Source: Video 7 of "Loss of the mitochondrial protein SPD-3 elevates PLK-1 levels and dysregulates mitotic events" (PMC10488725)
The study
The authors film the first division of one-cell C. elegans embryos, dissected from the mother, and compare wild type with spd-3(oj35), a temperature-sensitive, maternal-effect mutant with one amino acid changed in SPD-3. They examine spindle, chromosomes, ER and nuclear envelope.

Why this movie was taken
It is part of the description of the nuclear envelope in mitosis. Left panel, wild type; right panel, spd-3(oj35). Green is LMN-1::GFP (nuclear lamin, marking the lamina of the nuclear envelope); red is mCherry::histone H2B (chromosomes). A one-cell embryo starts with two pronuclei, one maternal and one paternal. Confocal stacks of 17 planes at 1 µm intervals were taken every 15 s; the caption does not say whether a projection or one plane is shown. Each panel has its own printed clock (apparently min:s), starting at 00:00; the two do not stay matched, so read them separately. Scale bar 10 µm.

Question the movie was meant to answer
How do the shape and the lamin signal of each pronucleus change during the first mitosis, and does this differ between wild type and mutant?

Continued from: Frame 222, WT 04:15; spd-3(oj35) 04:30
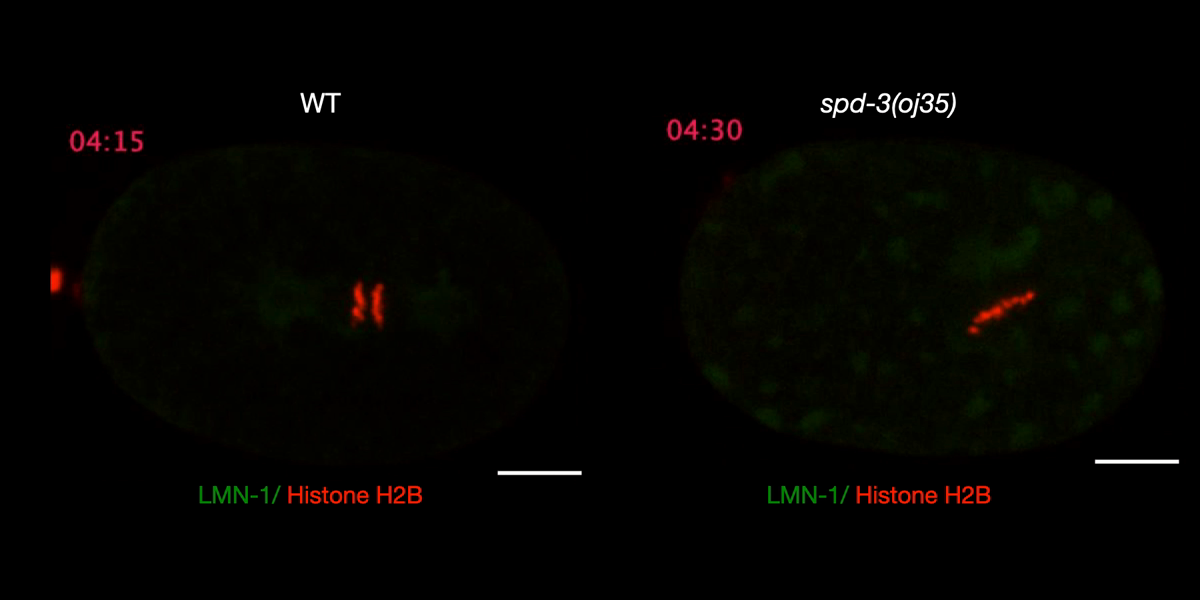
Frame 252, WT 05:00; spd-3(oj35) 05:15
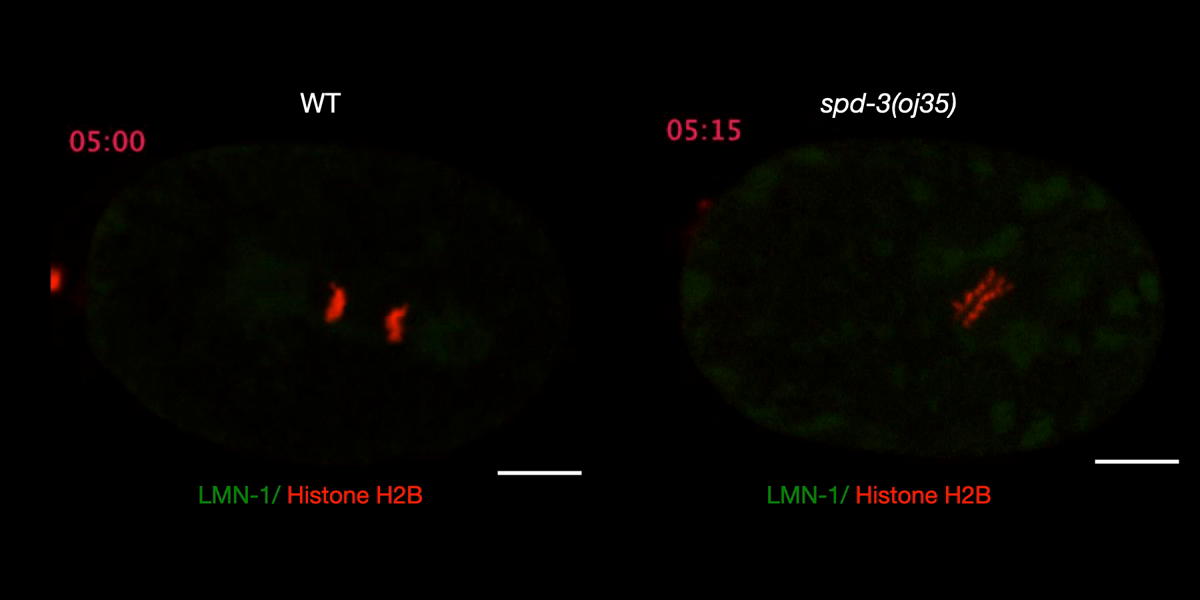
In wild type, the spindle is pulling the sister genomes apart and rocking as it does so. The gap grows from about 2 to 5 µm in the first 15 s, then slows, reaching about 7.5 µm by 05:00. The line joining the sets tilts back and forth across the long axis, and the posterior set swings farther, as expected if cortical dynein pulls harder there. In *C. elegans* embryos most of this separation has been attributed to spindle elongation, although a recent preprint adds chromosome movement toward the poles [PMC12621997]. The sets compact without a re-formed lamina, and only faint LMN-1 haze lies poleward of them.

In spd-3(oj35), the plate stays single through 05:00 and then splits into roughly parallel rows, so anaphase begins despite the late union. Onset comes about 3 min after the bright lamina is lost, versus about 1.75 min in wild type, but only about 2 min after the shared plate formed, no longer than wild type's 2.5 min. Any delay therefore probably arose before union, not after. Over 45 s the chromosomes also shift about 2.5 µm anteriorly, and a second faint LMN-1 zone appears opposite the first, so the two presumed poles flank an oblique spindle that is moving toward mid-cell. Chromatin between the rows could be lagging or overlapping.

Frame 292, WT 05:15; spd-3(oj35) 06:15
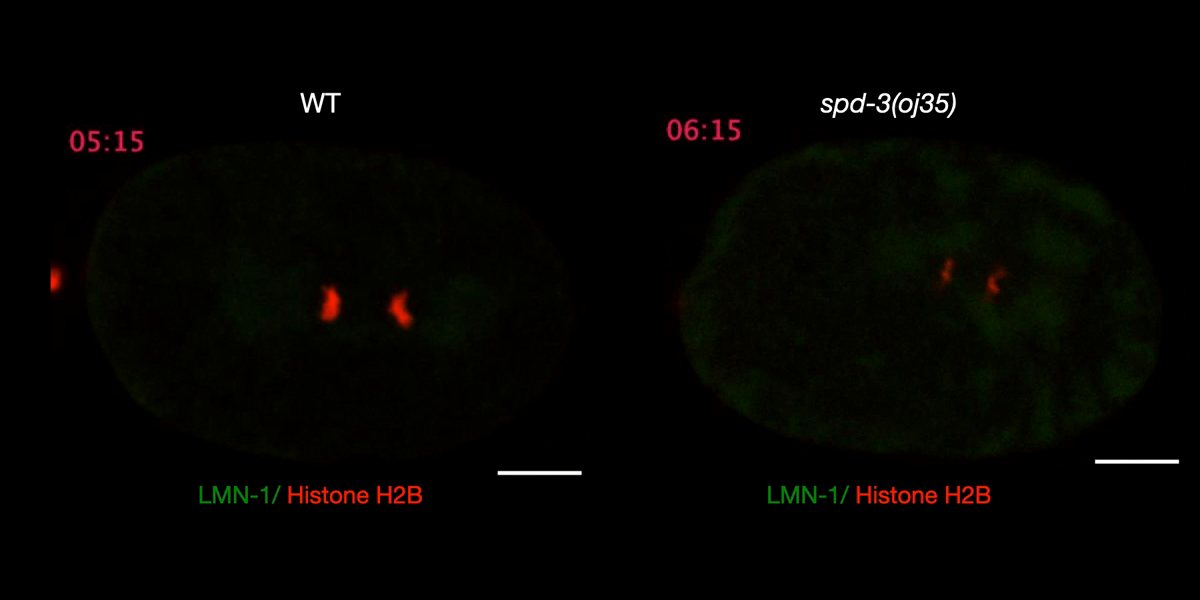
In spd-3(oj35), the two united genomes now separate as sister sets, and the misaligned spindle swings toward the embryo's long axis as they do so. The rows part cleanly by 05:30, so the chromatin seen between them was probably overlap rather than persistent lagging, and no bridge is visible. Their separation is about 3 µm in that first 15 s and then grows by about 1 µm every 15 s to nearly 6 µm at 06:15, whereas wild type reached about 5 µm in its first 15 s and 8 µm one minute after anaphase onset. Weaker cortical pulling or elongation could explain this, but the sets also dim and shorten, so tilt through focus may hide part of the distance.

The line joining the sets rotates from roughly 40° to 10° off the long axis, suggesting that cortical forces still act and partly correct alignment. A faint LMN-1 ring beside the posterior set probably marks membrane around a spindle pole, with the older haze on the opposite side of the chromosomes: the study's nuclear-pore-protein film shows similar rings around both poles, and neither chromosome set has a re-formed lamina. Wild type advances only 15 s; its sets swing back toward the axis.

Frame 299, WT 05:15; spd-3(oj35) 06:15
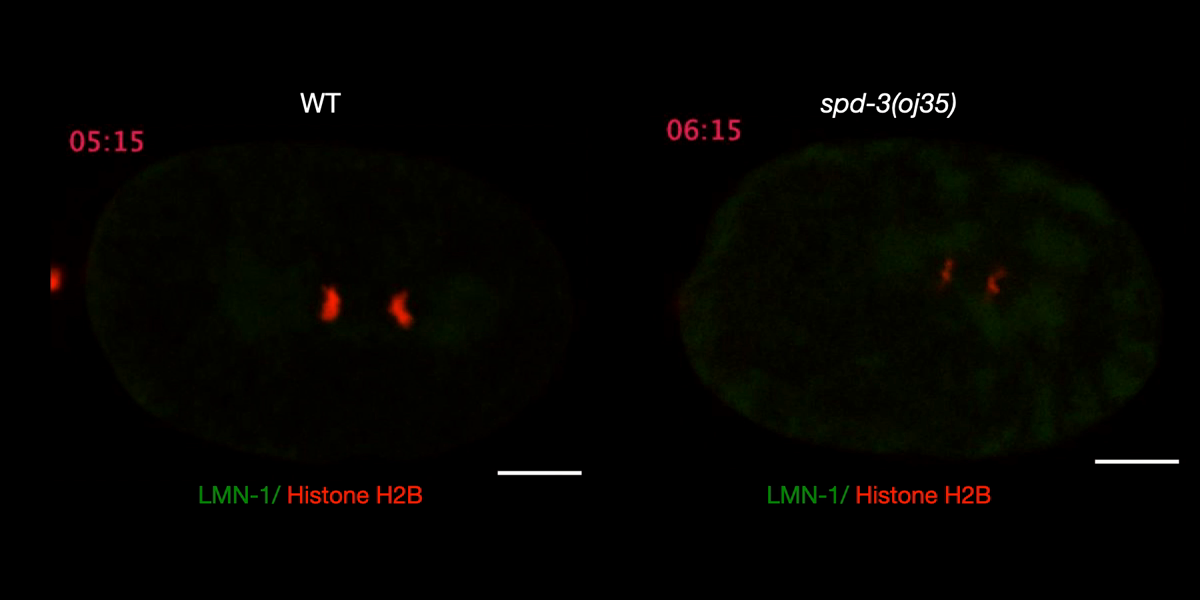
Neither embryo advances here: both clocks and both pairs of sister chromosome sets are unchanged, so this is a held image and says nothing about whether anaphase has slowed or paused. Both embryos remain in anaphase with condensed chromatin and no lamin rim around any set, so nuclear reassembly is not yet visible in either.

For the question asked, the evidence so far is that the wild-type pronuclei shrink and fold together, with the paternal lamina thinning somewhat earlier and bright lamin, including the boundary, lasting until both genomes share a plate. In spd-3(oj35) the paternal lamina collapses first, the maternal one follows, and both are reduced to faint halo before the genomes unite. Because the male pronucleus also becomes permeable first in normal embryos [PMC8956289], the mutant seems to exaggerate a normal order rather than invent one. Unequal access to centrosomes and the mitotic kinases they carry could do this, since the pair stayed posterior with its boundary transverse, but this is a guess from one embryo of each genotype.

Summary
At first mitosis, the two pronuclei must bring their genomes onto one spindle, which requires their laminae to soften and open. From other work, PLK-1 loosens lamin while centrosomes and dynein pull on the envelopes, and the male pronucleus becomes permeable first [PMC8956289]. In wild type, the pronuclei centered and rotated (00:00-01:00) while both laminae crumpled. By 01:30-01:45 one plate lay across a boundary lamin that was thin but unbroken; that boundary was lost by 02:15, and by 02:30 only a faint lamin lens surrounded the plate. Sister sets separated from 04:15, reaching about 8 µm by 05:15.

In spd-3(oj35), the pair stayed posterior, its boundary transverse. Internal LMN-1 fell in both pronuclei from the first frames. The paternal lamina was in scraps by 01:15; the maternal pronucleus shrank, and its bright rim was lost by 02:15, leaving a faint halo. The genomes met at 03:00-03:30 on an oblique plate that straightened by 04:30. Anaphase began at 05:15, and the sets' axis swung toward the long axis, with a separation of nearly 6 µm at 06:15. Neither embryo visibly re-formed a lamina.

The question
In wild type, both pronuclei flatten, shrink and fold together (00:30). The paternal outer lamina thins first (00:45-01:00), but lamin persists at the spindle-facing ends and along the boundary until the genomes share a plate (01:45). In spd-3(oj35), the pronuclei differ more: the paternal one is angular, with less than half its partner's internal LMN-1, and loses its lamina first, while the maternal one starts round and lamin-rich (00:00), then shrinks and empties gradually (to about 15% by 01:45). Both bright laminae are gone before union. LMN-1 rises in the mutant's cytoplasm as it leaves the pronuclei, so bleaching is not the main reason. The movie therefore answers partly: the difference is clear in these embryos, but there is one per genotype, the clocks are not aligned to a common stage, and focus could alter the rim. It does not show the cause.

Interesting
1. In wild type, the plate forms across a boundary whose lamin is still continuous, so alignment precedes opening; in the mutant the bright laminae go before the genomes meet. A persistent shared boundary may help hold the two sets side by side. The order is fairly sure; the function is a guess. Faint LMN-1 lingers near presumed spindle poles in both. Test: image lamin with a membrane marker and tubulin, and use non-phosphorylatable lamin.

2. The mutant's paternal pronucleus holds about 2.6 times less internal LMN-1 than its partner at the first frame, against 1.3 times in wild type. Since paternal permeabilization normally comes first, the mutant may stretch that interval, perhaps through unequal centrosome contact, or the paternal pronucleus may import less. An angular paternal and round maternal pronucleus recur in the study's mutant membrane-marker films. The cause is uncertain. Test: follow an import reporter and nucleoporins with labelled centrosomes, and ask whether moving the centrosomes changes the order.

3. Anaphase begins about 2 min after union in the mutant, close to wild type's 2.5 min, but 3 min after bright lamin loss, versus about 1.75 min. The checkpoint may wait for the late genomes to attach. This is tentative, since union was timed to within one or two frames. Test: measure many embryos, with and without the checkpoint protein MDF-2 (Mad2).

